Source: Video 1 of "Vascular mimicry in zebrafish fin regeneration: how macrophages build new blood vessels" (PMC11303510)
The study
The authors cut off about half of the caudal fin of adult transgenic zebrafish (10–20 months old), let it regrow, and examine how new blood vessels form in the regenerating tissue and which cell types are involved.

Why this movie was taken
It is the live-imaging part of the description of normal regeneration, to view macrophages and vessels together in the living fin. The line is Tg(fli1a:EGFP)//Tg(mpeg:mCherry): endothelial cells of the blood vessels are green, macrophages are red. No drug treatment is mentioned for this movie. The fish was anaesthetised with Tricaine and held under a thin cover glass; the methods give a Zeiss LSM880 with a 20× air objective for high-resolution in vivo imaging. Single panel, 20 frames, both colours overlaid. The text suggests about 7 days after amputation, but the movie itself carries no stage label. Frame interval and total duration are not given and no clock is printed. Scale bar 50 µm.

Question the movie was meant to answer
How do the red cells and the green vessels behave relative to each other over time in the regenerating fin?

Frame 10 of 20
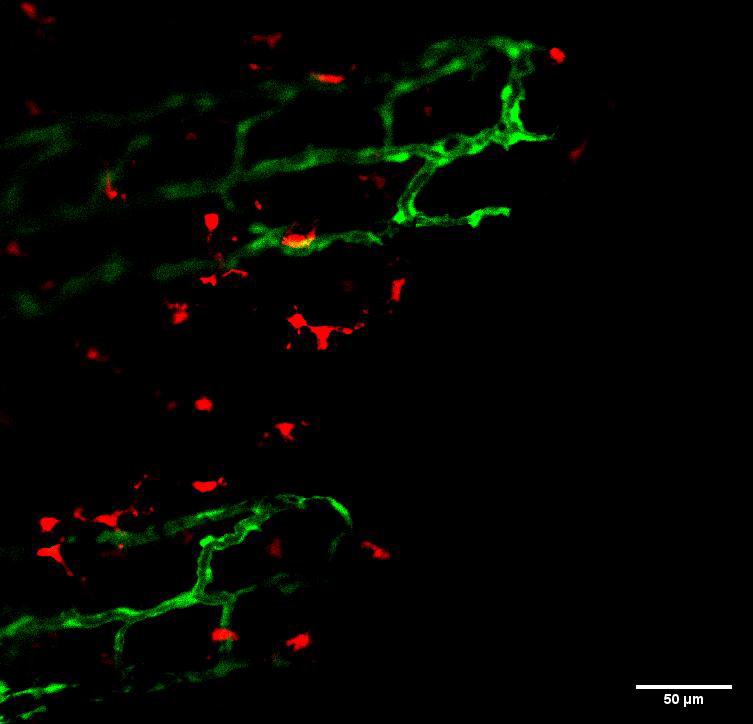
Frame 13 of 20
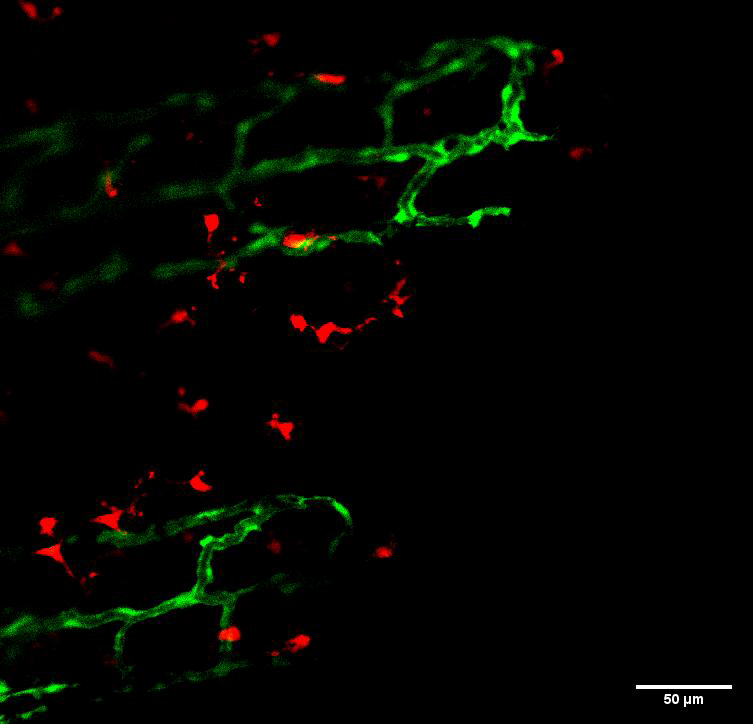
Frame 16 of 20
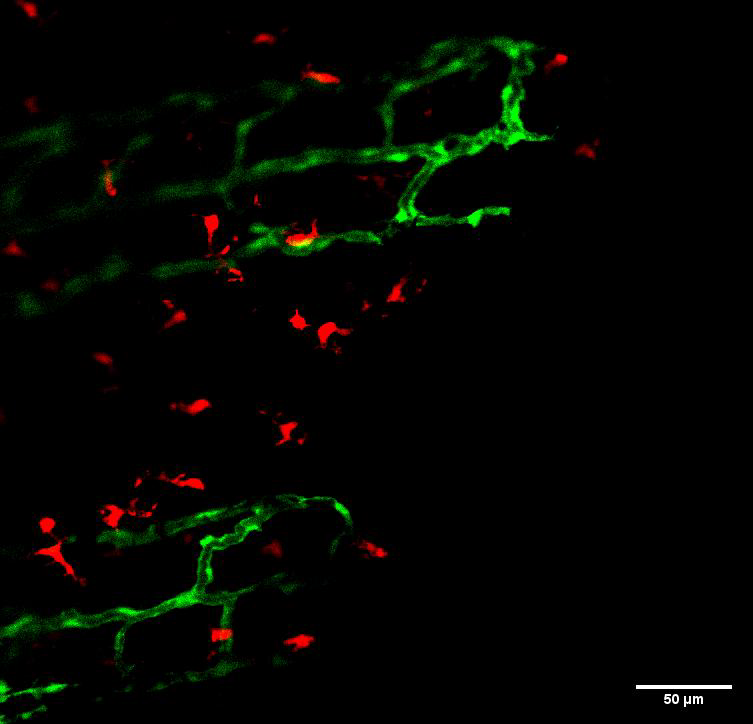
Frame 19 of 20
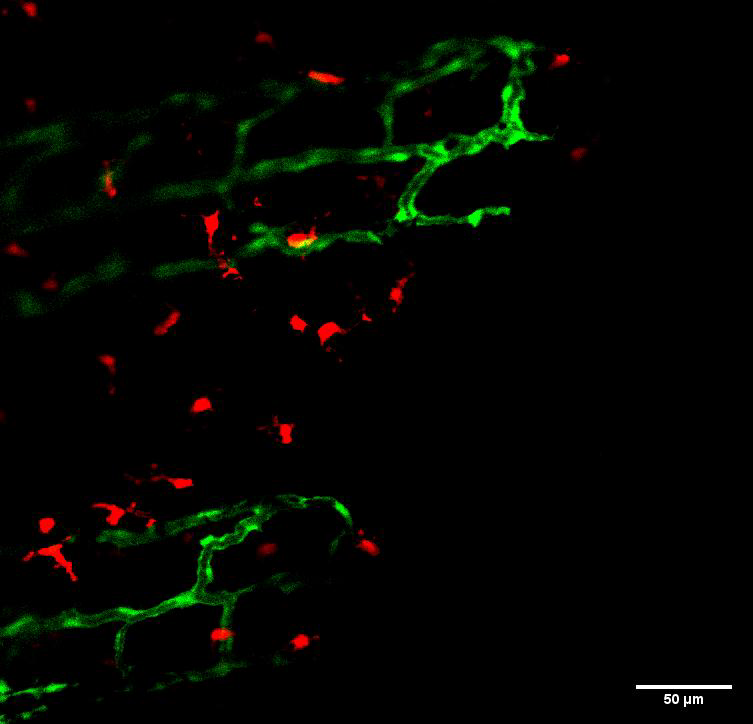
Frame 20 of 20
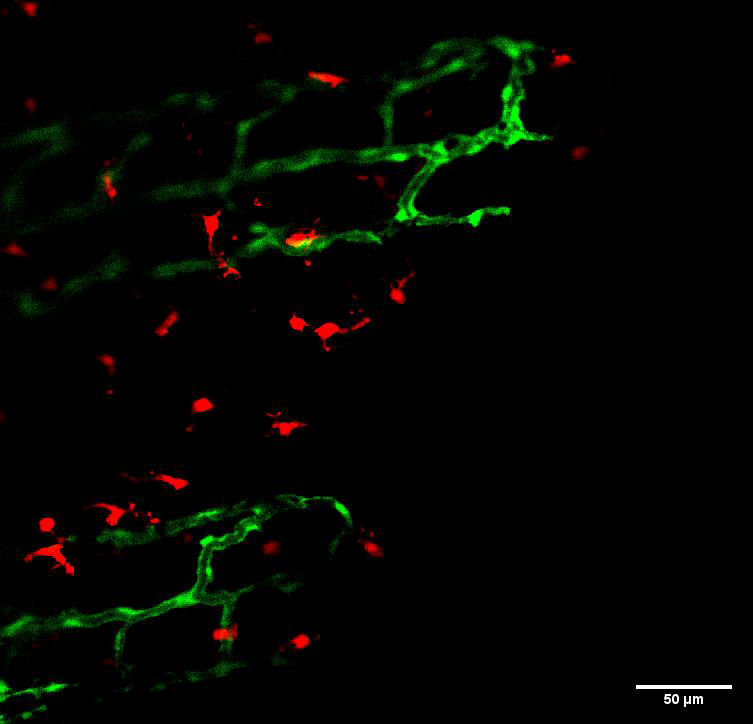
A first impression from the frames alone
A beaded chain forms between two macrophages before one moves toward the other. Seen: from about frame 10 the proximal neighbour raises thin, beaded processes, and by frames 13-14 a row of puncta spans much of the gap. In frames 15-16 the other cell extends a thick process along this line, then its body shifts proximally while a thin thread remains ahead of it. Inference: the link may guide or pull the cell, or both may reuse a matrix or nerve track. The order, link first and body movement later, is more specific than general surveillance.

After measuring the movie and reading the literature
Macrophage turns before its beaded bridge fills in
In a regrowing zebrafish fin, one macrophage begins to shift toward a neighbour before a row of red beads fills the space in front of it, and in none of 20 frames are the two cells visibly joined, so the movie does not show a link that pulls or guides the cell.

What cannot be tested comes first: there is one pair in one movie, no clock, no depth, no marker for which cell owns the beads, and no cut experiment. Cause is therefore untested.

In this field of regenerating adult fin, two macrophages lie just above the lower vessel network. The distal one shifts 19 um, more than any other long track, in tissue that drifts by at most about a pixel. The first reader saw a beaded chain form from the neighbour and the cell then move along it. The beads, a thick process at frame 15 and the later movement are real.

The order is not as described. The cell loses its distal process between frames 11 and 12 and its rear then advances steadily. The outer half of the gap fills only at frames 14-15, after 4.1 um of the movement since frame 10; another 12 um follows. On the other side, the neighbour's leg and mid-gap beads brighten at frames 10-13, as early as the turn itself. Part of the chain is also old: one bead is there in 19 of 20 frames, and the neighbour's leg already reached towards it at frame 5 without consequence.

Nor is a link seen. In 0 of 20 frames do the bodies join above 2 grey levels. Three obvious processes score 36-136, but a fainter visible arc scores only 8, so a fine thread could be missed. The inner bead joins the moving cell late (74 and 104 at frames 19-20), suggesting that the outer chain is its own process (inference).

The simplest reading is an ordinary change of polarity. I tested whether processes lead movement in 18 cells. Support is weak: 14 of 18 are positive for the next two frames (median r 0.16), but 5 of 18 when the interval starts a frame later, and in the focal cell movement precedes the process. So I do not claim that the process steers the cell. Over the whole movie, 7 of 7 displaced cells have processes mostly on the side they shift to, but over the same frames. In a second pair with beads, movement also comes before the process.

The paper's text concerns macrophages and endothelial cells. Its Fig. 2c shows this field with the beads unmarked. Dynamic dendrites and migration are known for mpeg-labelled cells in adult zebrafish skin. A 2018 review knew of no macrophage nanotubes in vivo, so a true link would matter. What remains is one converging pair; interest is low.

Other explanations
1. Shared track (collagen, nerve) or shared object near x138,y482. For: a persistent bead in 19 of 20 frames, both cells reach towards it. Against: no track label; it may be a piece of the neighbour or a third cell at another depth. About 0.18.
2. Macrophage-macrophage nanotube or filopodial link that guides or pulls. For: convergence; the neighbour's leg and mid-gap beads at frames 10-13 are as early as the turn; most displacement follows frame 14; a thread below display threshold would be missed, since one visible control scored only 8. Against: 0 of 20 frames joined; the neighbour's leg is weak at frame 14 (mean 14) just as the outer chain appears; the frame 5 leg had no follow-on. About 0.07.
3. Artefact of drift or noise. Against: drift at most about 1 px, bright signal over many frames. About 0.05; but compression and a thin section probably exaggerate the beading.

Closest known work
Nearest: PMC12516128 (opened in passages). Langerhans cells labelled mpeg1.1:mCherry in adult zebrafish epidermis use dynamic dendrites to survey and migrate to wounds; some put dendrites but not the body into the wound. Same: adult fish, mpeg-driven label, dynamic processes and migration. Differs: scale skin, scratch wound, no pair. Left as new: only one pair of converging macrophages in regenerating fin.
PMC5788888 (opened in passages): review of myeloid nanotubes; filopodia may convert to nanotubes; to its authors' knowledge in 2018 none for macrophages in vivo. Differs: requires a join, not seen here.
PMC7479939 (opened in passages): macrophages drag airineme vesicles of pigment cells, with the filament trailing. Differs: here the thread is red and ahead.
PMC6478854 (opened in passages): macrophages move towards contracting fibroblasts in collagen. Differs: in vitro, fibroblast source.
PMC4067955 (opened in passages): mpeg1 macrophages in adult tail-fin regeneration, population level.
PMC6787037 (not opened, abstract): macrophage polarisation affects nanotubes.

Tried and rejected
Drift (at most about 1 px). Threshold connectivity: 0 of 20 frames joined, four controls 136, 76, 36 and 8. Gap brightness against speed: no clear lead. Breakpoint fit: frames 12-14 equivalent. Attraction to near neighbours: mixed cosines. Does process direction lead movement in 18 cells: weak at once, absent later, so my first draft's claim that the cell follows its protrusion was narrowed. Second pair: movement precedes process. A check stopped with an error at frame 20 of its gap loop; lag test redone in a check. Searches for macrophage nanotubes in zebrafish gave no direct match.

